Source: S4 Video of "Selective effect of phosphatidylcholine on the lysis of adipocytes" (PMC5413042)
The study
The authors compare phosphatidylcholine (PPC) and deoxycholate (DC, a bile salt and detergent), the two main components of a formula injected to reduce local fat deposits. They test each on cultured mouse 3T3L1 preadipocytes, on adipocytes differentiated from them, and in rat fat pads.

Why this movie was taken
It is one of four live-imaging movies (preadipocytes or adipocytes, each with PPC or DC). This one shows differentiated 3T3L1 adipocytes treated with 0.025% DC for eight hours. Single greyscale panel from a confocal microscope; no fluorescent marker is mentioned, and the image looks like transmitted light. The white dots in the cells are lipid vacuoles of mature adipocytes. Not every cell in such a culture differentiates fully. There are 300 frames; the frame interval is not stated and no clock is printed (about 1.6 min per frame if evenly spaced over eight hours). The scale bar at top right is unlabelled; it is probably 20 µm, as in the related figure.

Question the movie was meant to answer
What, if anything, happens to the adipocytes and their lipid vacuoles during eight hours in DC?

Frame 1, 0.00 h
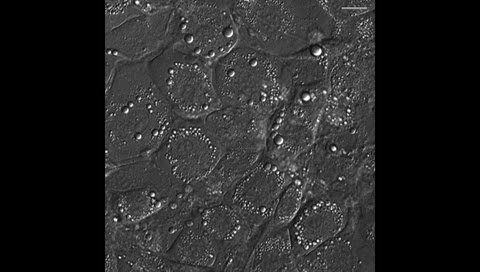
These 3T3-L1 adipocytes form a packed sheet and store triglyceride in many small droplets, unlike the single large vacuole of a mature white fat cell in tissue. Each droplet is a neutral-lipid core under a phospholipid monolayer coated with proteins such as perilipin, which control lipase access. The oily core refracts strongly, so droplets stand out without a label. In many cells they ring a granular central zone, probably the nucleus and organelle-rich cytoplasm, with smoother cytoplasm outside. Droplet load varies: some cells hold a few large droplets, others dozens of fine ones, and several almost none, consistent with uneven differentiation.

Deoxycholate can insert into the plasma membrane and, at sufficient dose, make it leaky or dissolve it. At 0.025% (about 0.6 mM) it is probably below its usual micelle-forming range, so gradual permeabilization is as plausible as outright solubilization. The test is whether the cells lyse, or instead survive and consume their fat by lipolysis, which should shrink droplets while the cells stay intact.

For now the cells look structurally intact: they remain spread, many borders are continuous, droplets are round and discrete, and no widespread blebbing or swelling is evident. Morphology alone cannot rule out early membrane leakage.

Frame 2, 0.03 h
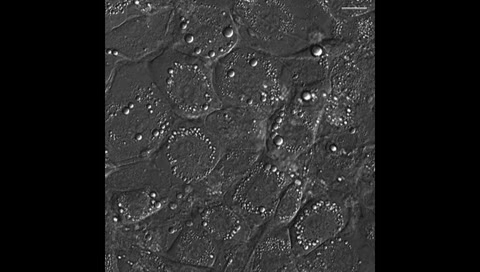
The adipocytes hold their structure over this first minute or two. The same cells keep their outlines, the large droplets stay round, similar in size and almost in place, and no cell bursts, rounds up or blebs. That argues against immediate, wholesale solubilization of the plasma membrane, which a detergent well above its lytic dose can cause within minutes, though slower permeabilization remains open. No loss of stored fat is detectable, and lipolysis would be expected to take much longer to shrink droplets visibly.

The only movement is slight: fine droplets shift relative to one another within their clusters, while the rings around the central zones persist. This suggests the cytoplasm is still fluid enough for small droplets to jostle. Two frames cannot separate thermal motion from motor-driven transport along microtubules, so the jostling does not prove that the cells are still making ATP.

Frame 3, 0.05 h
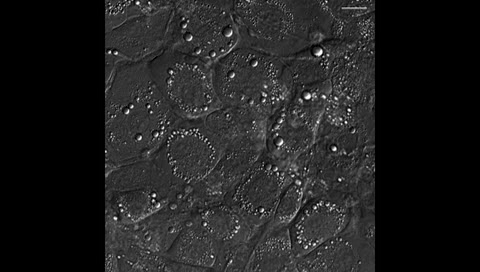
The adipocytes remain structurally intact about three minutes in, with no visible lysis or fat loss. Their outlines hold, and the larger droplets stay round and about the same size, shifting only slightly. The fine droplets again change places with their immediate neighbours, yet each ring around a central zone keeps its shape. Local jostling inside a stable ring suggests that something still confines the droplets, probably the cytoskeleton or the packed organelles they surround, and that deoxycholate has not yet visibly disrupted that organization.

One exception may be a small, droplet-poor cell in the upper right part of the sheet, where a smooth, paler wedge now stands out along its border. This could be a membrane ruffle, an early local swelling or a slight focus change; it counts as an event only if it persists or grows. Slow membrane leakage remains untested.

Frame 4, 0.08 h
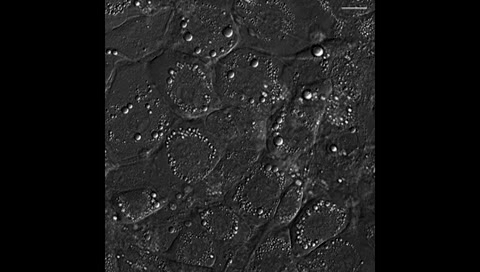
The adipocytes remain intact at about five minutes, and their stored fat shows no measurable loss. Borders stay continuous, and the large droplets keep their size and nearly their positions. In the well-loaded cell at the lower right of the sheet, the ring droplets have swapped places with close neighbours, but none has crossed into the granular central zone. Small droplets are therefore still mobile but confined. Large ones barely move, as expected if viscous drag and crowding limit them, though that size dependence fits both thermal motion and weak motor-driven transport.

The pale wedge on the small droplet-poor cell near the upper right is still there and about the same size. Its persistence makes momentary flicker less likely, but without growth it is not a spreading bleb, and a stable membrane fold or thin lamella is as plausible as local swelling. Deoxycholate may already be entering membranes, but nothing here shows it.

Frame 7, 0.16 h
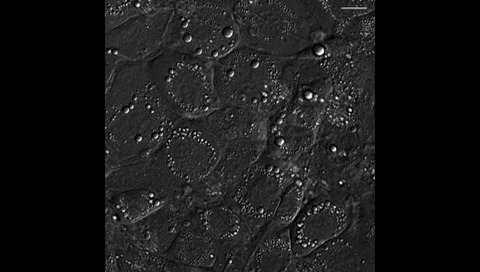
The adipocytes still show no lysis or fat loss at about ten minutes; they mainly rearrange droplets within intact cells. In the cell right of centre, the chain of mid-sized droplets beside the largest one bends outward as one droplet moves toward the cell border, while the largest stays nearly in place. This droplet moves separately from its neighbours, so whole-field drift cannot explain it; local cytoplasmic flow, release from a cytoskeletal contact or motor-driven transport could.

In the same cell, a pale granular patch over the central zone gives way early in the interval to smoother, darker cytoplasm, and it does not return. Organelles may have moved aside, or surface membrane may have flattened, but a small focus shift is also plausible. The border of the ringed cell at upper left also sharpens, with no bleb or gap, so that is not damage. The wedge at upper right persists without clear growth, favouring a stable fold over progressive swelling.

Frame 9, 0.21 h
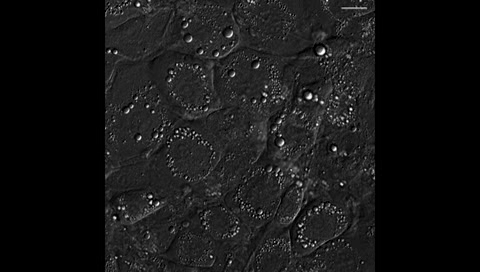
The adipocytes stay intact at about thirteen minutes, with no lysis, blebbing or measurable fat loss, and their droplets keep making small local rearrangements. In the cell right of centre, the outward bend in the droplet chain holds without progressing: the displaced droplet stays near the border while a smaller one beside it shifts back and forth. The earlier movement was therefore a short step to a new resting place, not the start of steady transport or expulsion.

In the small cell at the lower left of the sheet, droplets at both ends regroup within an unchanged outline, so its cytoplasm still lets them move. The ring in the cell left of centre looks crisper along its lower side, but a slight focus change would explain this without new droplets. If the scale bar is 20 µm, that ring is over 30 µm wide, too wide for most nuclei, so it probably encloses organelle-rich cytoplasm as well. Deoxycholate's membrane effects remain invisible.

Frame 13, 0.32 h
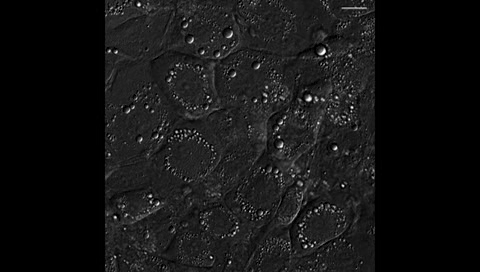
The adipocytes stay closed and keep their fat, but the cell right of centre now seems to be changing shape. Part-way through the interval its upper-left margin emerges as a curved edge. The edge along its lower right also becomes more continuous, and both remain to the end. Where contrast comes from optical-thickness gradients, this fits a cell margin growing steeper as the cell thickens or draws away from its neighbours. Early deoxycholate leakage could cause such swelling by letting in ions and water, but cytoskeletal contraction or a lasting focus shift would look similar.

The ringed cell at upper left also gains a clearer margin, so my earlier judgement that its sharpening was "not damage" was too firm. The ring left of centre looks slightly wider, within what focus could produce. Large droplets keep their size, and the bent chain stays near the border, so neither lipolysis nor fat release is visible. Further rounding, gaps or blebs would support swelling or detachment.

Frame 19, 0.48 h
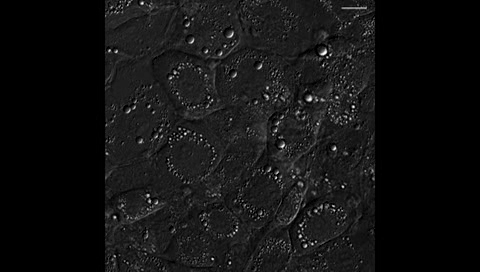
The adipocytes remain closed and keep their large droplets at nearly half an hour, while the smaller droplets reorganize. In the cell right of centre, fine droplets become easier to trace along the far side of the central zone from about midway through the interval, so a loose chain now looks more like a ring. Existing droplets probably moved around the organelle-rich centre or into focus; new droplet formation is not needed. In the ring left of centre, the dense upper cap loosens without the ring breaking, so confinement still holds.

The curved margin right of centre persists but does not advance into rounding, gaps or blebs. This weakens progressive swelling as its cause and leaves modest retraction or a focus change. Two small droplets beside the largest one in the neighbouring cell fade at the end, but leaving the focal plane explains that as well as fat loss. Continuing rearrangement shows a fluid cytoplasm, though it does not establish that deoxycholate has left membranes leakproof.

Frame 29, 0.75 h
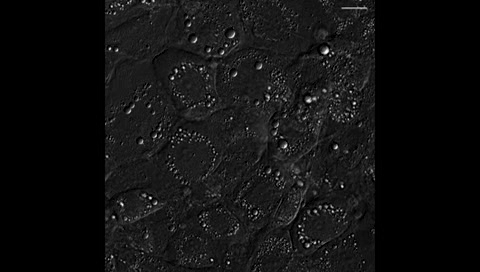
The adipocytes remain closed and fat-laden at about 45 minutes, but the small droplet-poor cell near the upper right remodels its edge in a burst. Its pale wedge vanishes within a few minutes at about 0.6 h. At the same time, one small droplet beside the wedge separates from the large one and shifts toward the ringed neighbour, while the large droplet steps aside and partly drifts back. The burst is confined to this area while the rest of the sheet keeps its pace, so a focus change is unlikely. A membrane fold or thin lamella probably flattened or retracted and pulled the nearby cytoplasm, so my earlier "stable fold" was too strong. Deoxycholate could contribute, but ordinary actin-driven edge remodelling would look the same.

The lower-right ringed cell is losing fine droplets: those resolved in its ring fall from about 45 to 34, mostly on one side, while the droplets that remain are discrete and bright. Fine droplets could be fusing, passing their fat to larger neighbours or leaving the focal plane; no merger is resolved. Large droplets elsewhere keep their size, so neither lysis nor measurable lipolysis is evident.

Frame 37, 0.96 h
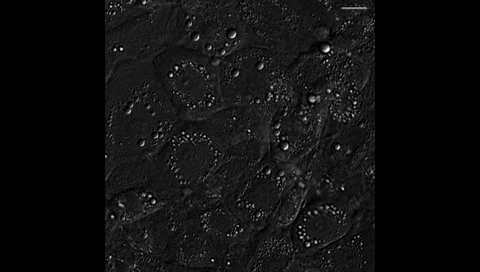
The adipocytes stay closed and fat-laden as they near one hour, but their small droplets are regrouping more than before. The small ring at lower centre opens along its lower side, and its droplets gather into clusters on either side; the ring just above it also becomes clumpier at its lower end. The cells and their larger droplets do not shrink, so redistribution or leaving the focal plane explains the gaps better than fat consumption. Clumping could reflect altered cytoskeletal support under deoxycholate, but normal droplet traffic is equally possible. My earlier claim that the rings are stably confined now holds only for some cells.

In the cell right of centre, another droplet joins the upper end of the chain, which curves further around the smoother central zone. Near the left edge, two droplets move inward together, mostly late in the interval and farther than the field drifts, suggesting a shared cytoplasmic or cytoskeletal shift. The thin diagonal margin beside the cell right of centre fades, consistent with flattening, retraction or focus. No lysis is visible.

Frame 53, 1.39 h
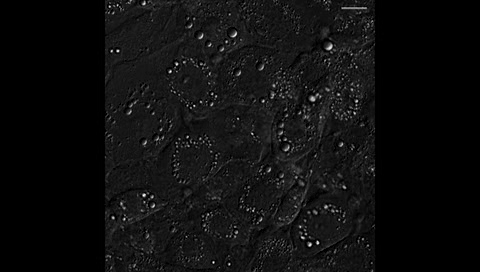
The adipocytes remain closed and fat-laden at about 1.4 hours, but the ringed cell at upper left loses its distinct margin almost at once. The edge around its smooth peripheral cytoplasm is clear until about 1.15 h, largely gone within one and a half minutes, and does not return. Its droplet ring stays round and crisp, so the cell has not burst. Cells farther across the sheet show no such step at that moment, which argues against a focus shift. Its thick edge or overlapping lamella probably flattened or let go of a neighbour. This is the opposite of the steepening expected from swelling; it could be deoxycholate weakening cell contacts or ordinary edge release.

Droplets keep regrouping. In the cell right of centre they form a more complete ring, while the ringed neighbour to the right keeps its open centre and about the same number of droplets. The ring left of centre narrows and squares off. Large droplets do not shrink, so neither lipolysis nor fat release is measurable. The paired droplets near the left edge drift back outward, so their earlier inward step was not directed transport.

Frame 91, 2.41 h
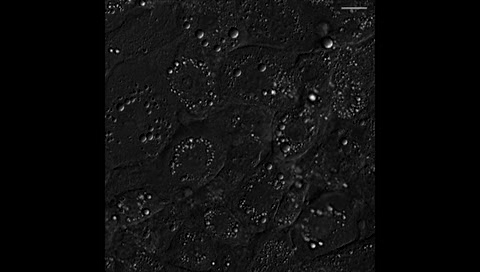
The adipocytes keep their fat through about 2.4 hours, but some may be starting to change height or shape. In the lower-right ringed cell, the upper and left droplets blur and the ring becomes gappy, and by the end a smooth, curved margin stands out above it. This could mean local thickening or lifting, as leak-driven swelling might produce, but contraction or focal drift would look similar. A hazy round body above the large droplet near the upper right also enlarges; it is either a bleb or an out-of-focus droplet.

Droplet traffic continues. The ring left of centre rounds up again after squaring off, while a margin sharpens along its cell's lower right, so that distortion was reversible. Near the left edge, two larger droplets come to lie side by side without visibly merging. The small lower-centre ring splits further into clusters. Large droplets elsewhere hold their size, so regrouping explains the changes better than lipolysis, and no cell has visibly lysed.

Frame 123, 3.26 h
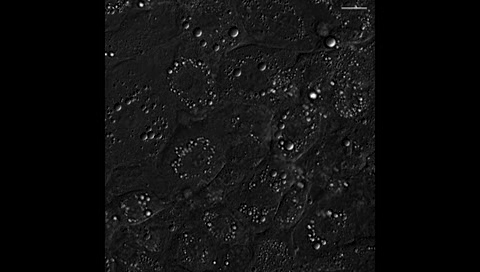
The adipocytes remain closed and fat-laden through about 3.3 hours, and the lower-right cell relaxes instead of swelling further, much of it within minutes. At about 2.5 h its upper-left droplets blur as those along its lower left begin to sharpen into a distinct chain, and the curved upper margin is gone by about 2.7 h. Opposite changes on two sides of one cell, with its neighbours steady, mean that the droplet cage tilted or settled to a new height; a focus shift would not do this. The cell had probably lifted locally and then flattened, which weakens steady leak-driven swelling there. The hazy body near the upper right also stops enlarging, so it is not a growing bleb.

Droplets still regroup: the ring left of centre buckles inward at its upper left while its lower side fills in, and the droplets of the lower-central cell tighten into two clusters around a cleared middle. The two small droplets at the left edge, a fixed distance apart, move outward together against the slight drift of the sheet, which suggests shared cytoplasmic flow or a common anchor. Large droplets keep their size, so neither lysis nor measurable lipolysis is evident, though subtle deoxycholate leakage remains untested.

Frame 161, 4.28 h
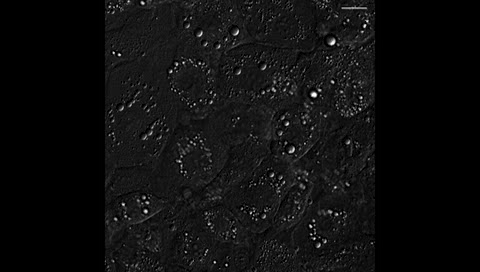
The adipocytes remain closed and fat-laden at about 4.3 hours, while some consolidate small droplets and others redistribute them. In the cell at the upper-right corner, a crowd of fine droplets thins from about 17 to 10 as one droplet beside it becomes larger and brighter. Fusion, or lipid passing from small droplets to a larger neighbour, would produce this. In other work, adipocyte Cidec at droplet contacts moves fat from smaller to larger droplets over minutes to hours (PMC9989828). A height change could contribute, and no merger is resolved.

In the ring left of centre, the sides draw closer from about 3.6 hours, the lower side opens and the upper-left droplets blur. That droplet cage probably deforms and shifts in height, while the cell's lower-right margin softens into a broader curve. The lower-central droplet clusters spread back around the cleared middle, so their separation was reversible. In the cell right of centre, one left-side droplet looks larger and sharper from about 3.6 hours, through focus, movement or fusion; its largest droplet later moves away from the chain. The pair near the left edge reverses inward, weakening the case for directed transport.

Large droplets show no consistent shrinkage, so neither net fat loss nor lysis is evident.

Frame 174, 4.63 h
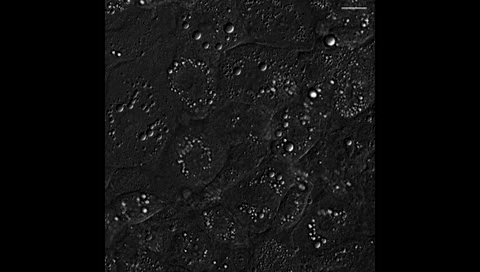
The adipocytes stay closed and fat-laden at about 4.6 hours, and the upper cell with several large droplets now shifts its droplets as a partly coordinated set. Its largest droplet moves toward the opposite side of the cell, slowly at first and faster near the end. The droplets at the opposite side and base move in other directions, so that together they appear to circulate around the central zone. Neighbouring cells barely shift, which rules out field drift. Slow cytoplasmic circulation, or rotation of the nucleus with its attached cytoskeleton, would fit, but this one short arc cannot establish either.

In the cell right of centre, the left-side droplets line up into a steeper chain, and the one that had seemed enlarged now looks smaller. That favours focus or movement over the fusion I considered earlier. The ring left of centre stays open below. Large droplets elsewhere keep their size, so deoxycholate has produced no visible lysis or measurable fat loss.

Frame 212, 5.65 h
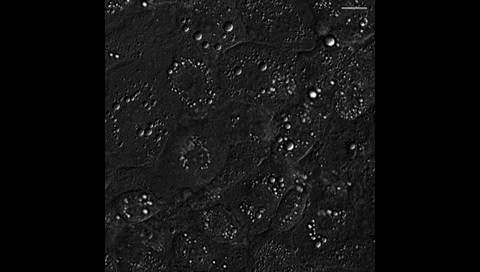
The adipocytes remain closed and fat-laden at about 5.7 hours, but their droplets are still being rearranged within each cell. Right of centre, the droplets along one side slide progressively toward the largest droplet, which barely moves, and the opposite side of the ring flattens, so the cage becomes shorter and lopsided. Such cell-specific movement suggests local cytoskeletal pulling or a shifting nucleus rather than field drift, though force and motor activity are not visible.

The ring left of centre becomes smaller, with its lower end drawing upward and a few droplets appearing inside it, while droplets in the cell below it cluster at one end. In the far-left cell, several spread apart around a clearer centre. The largest droplet in the upper cell stalls, so the circulation I considered was not sustained.

Large droplets still show no consistent shrinkage, and none is seen escaping. Deoxycholate has therefore produced no visible lysis or measurable fat loss; this does not exclude subtle leakage or slow lipolysis.

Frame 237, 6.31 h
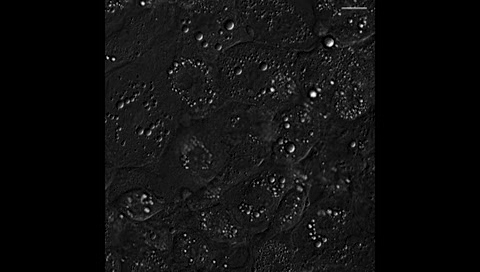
The adipocytes remain closed and fat-laden at about 6.3 hours, while a few rearrange their droplets or change shape. In the far-left cell, the upper chain and its largest droplet move inward as the pair near the field edge moves outward. These opposing shifts rule out field drift and suggest local cytoplasmic or cytoskeletal movement; they also partly undo the spreading I noted there.

Late in the interval the small cell at the lower left shows a more compact, distinct outline while its droplets blur. It may be thickening or contracting, carrying its droplets out of focus, though local defocus could contribute. Beside the upper cell, a small smooth oval becomes clear near the end; it could be a membrane fold, bleb or fluid-filled vacuole, and must persist or grow to suggest deoxycholate injury.

The ring left of centre neither narrows further nor recovers: it holds its reduced width of about 24 µm, against 41 µm at the start, if the scale bar is 20 µm. Its lower side stays open, so the contraction has stopped at a stable smaller cage. Large droplets elsewhere barely change in size, leaving no sign of net fat loss or lysis.

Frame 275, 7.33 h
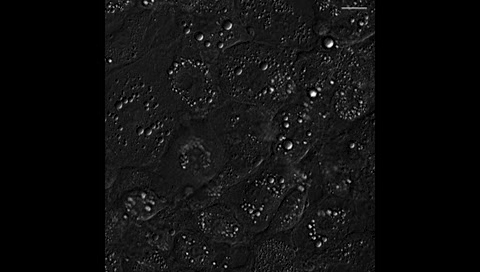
The adipocytes remain closed and fat-laden at about 7.3 hours and are still remodelling inside. Right of centre, the largest droplet creeps toward the droplets along the same side without changing size, while neighbouring cells stay nearly still. Local cytoplasmic flow or cytoskeletal pull is therefore likelier than field drift. In the upper cell, the largest droplet moves one way while those at the base move the other, a small arc that fits renewed circulation around the central zone.

The lower-central cell keeps its larger droplets in two clusters facing each other across a middle that holds only fine ones. The cap of the ring left of centre blurs further, probably through a height change or defocus rather than fat loss.

The oval beside the upper cell persists without enlarging, favouring a membrane fold or small vacuole over a swelling bleb. The small lower-left cell keeps its blurred droplets but loses part of its sharp outline, so progressive contraction is not supported. Neither lysis nor consistent droplet shrinkage is visible; subtle leakage or slow lipolysis remains possible.

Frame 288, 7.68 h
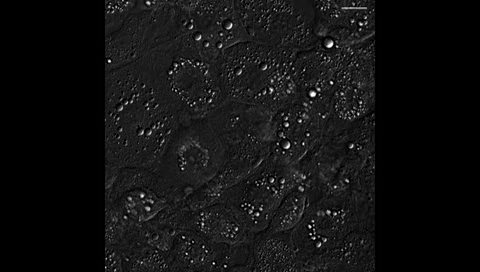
The adipocytes remain closed and fat-laden at about 7.7 hours, and two of them are still moving droplets internally. Right of centre, the largest droplet and the small ones on its far side shift the same way, toward one cell border, while the droplets above it hold position. The lower part of the cage therefore moves as a unit, which suggests local cytoplasmic flow or a shared cytoskeletal pull. A droplet just above the largest one becomes broader and sharper from about 7.6 hours; with no merger seen, a change in height is likelier than fusion.

In the upper cell, one side droplet climbs steadily past its neighbours and the base droplets creep toward that side, but the largest barely moves. This again argues against sustained whole-cell circulation.

The oval beside that cell persists at the same size and neither swells nor disappears, so it still reads as a fold or small vacuole and not as progressive injury. Large droplets keep their size, so neither lysis nor measurable fat loss is visible, although subtle leakage cannot be excluded.

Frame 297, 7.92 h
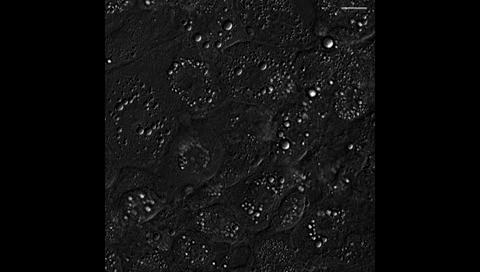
The adipocytes end nearly eight hours in deoxycholate closed, spread and fat-laden, with only small internal adjustments. In the upper cell, the side droplet that had climbed past its neighbours drops part of the way back, and the largest droplet shifts slightly in the same direction. This reversal again fits local back-and-forth cytoplasmic movement rather than circulation. Right of centre, the largest droplet and its cage almost stop moving, so the earlier shift of the lower cage was a short step.

The oval beside the upper cell is still there and has not enlarged, so a fold or small vacuole remains likelier than a swelling bleb. Near the right edge, a cell margin sharpens late, through slight thickening, ruffling or focus.

Large droplets show no consistent shrinkage and no cell visibly lyses. At this dose, deoxycholate therefore causes neither overt lysis nor obvious fat loss here; sublethal leakage or slow lipolysis would need dye-exclusion and glycerol-release assays.

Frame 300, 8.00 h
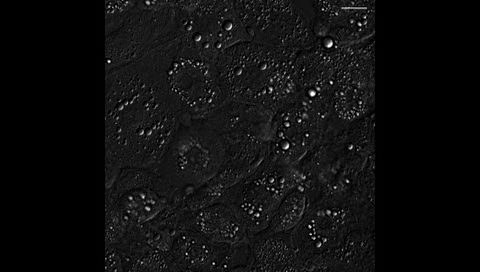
The adipocytes barely change over these last five minutes and end the eight hours still spread and holding their droplets. In the small cell at the lower left, one already blurred droplet fades a little while the sharper ones beside it keep their size, so it has more likely shifted in height than lost fat. The border of the cell just above it grows slightly more distinct, within what a small focus change could produce. In the upper cell the droplets stay almost in place, and the oval beside it neither swells nor bursts, which further weakens its reading as a growing bleb.

Over the whole movie, cell-specific and reversible droplet movements show a fluid cytoplasm early on, but they weaken: the larger droplets moved a median of about 1.5 µm in 13 minutes at the start and about 0.4 µm at the end. Whether that reflects settling, a stiffer cytoplasm or falling energy supply is not visible. My calling the cells "closed" was too strong, because continuous outlines do not show that membranes are sealed. At 0.025%, deoxycholate produced no visible lysis or consistent droplet shrinkage here; leakage, slow lipolysis and later death remain untested.

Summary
Differentiated 3T3-L1 adipocytes store triglyceride in many refractile droplets, often arranged around an organelle-rich centre. Deoxycholate could lyse them by disrupting membranes, or leave them whole while lipolysis shrinks the droplets. Neither outcome became visible. In the first 13 minutes the cells kept their outlines while droplets exchanged neighbours, so the cytoplasm was fluid. Two cells then changed height or edge in abrupt, local steps: the upper-left cell lost its distinct margin within about 1.5 minutes at 1.15 h, and the lower-right cell's droplet cage tilted or settled at about 2.5 h after a slow lift. Meanwhile fine droplets thinned in several cells, and the ring left of centre narrowed from about 41 to 24 µm by 5.65 h, then held. Droplet movement weakened throughout and was slight by the end, with modest late shifts right of centre and in the upper cell. Large droplets were retained throughout.

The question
The movie answers partly. At 0.025%, deoxycholate causes no visible bursting, detachment or general fat loss in these adipocytes. The same cells remain recognisable from 0.00 to 8.00 h, and the largest droplets keep their diameters to within about 10%. What changes is droplet arrangement, fine-droplet number in some cells, some cell margins and mobility. In the companion movie, preadipocytes at the same dose still crawl and divide, which also argues against outright membrane solubilization. A review reports that deoxycholate does not induce lipolysis in 3T3-L1 cells and that its lowest effective dose in cell-death studies was 0.1% (PMC8988282), consistent with both results here. Intact appearance still does not prove intact membranes, and slow lipolysis is untested. Without an untreated movie, the rearrangements cannot be attributed to deoxycholate.

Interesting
1. Droplet motion slows. Larger droplets moved a median of about 1.5 µm in 13 minutes at first and about 0.4 µm at the end. Confidence is high for the slowing and low for the cause. Frame-to-frame change also declines in the other three movies, and faster in phosphatidylcholine-treated adipocytes, so it need not be a deoxycholate effect; settling, cytoskeletal stiffening or falling ATP could explain it. Track droplets against vehicle controls, with ATP and dye-exclusion assays.

2. Fine droplets consolidate in some cells. Resolved droplets fall from about 30 to 10 at the upper-right corner, from about 45 to 28 in the lower-right ring and from about 47 to 22 in the lower-left cell near the bottom edge, while the upper-left ring changes little. At the upper-right corner a surviving droplet enlarges. Fusion, or Cidec-dependent transfer from smaller to larger droplets (PMC9989828), would explain this; live 3T3-L1 droplets have been filmed fusing without this drug (PMC5407891). Confidence is moderate, because height changes contribute and no merger is resolved. Test with BODIPY volume imaging and Cidec knockdown.

3. The ring left of centre contracts by about 40% in width and stays small, leaving a wide droplet-free periphery. Cytoskeletal collapse or central thickening could draw droplets inward. Confidence is high for the narrowing and low for the cause, because its cap blurs. Test with z-stacks and labelled microtubules, actin and nuclei.

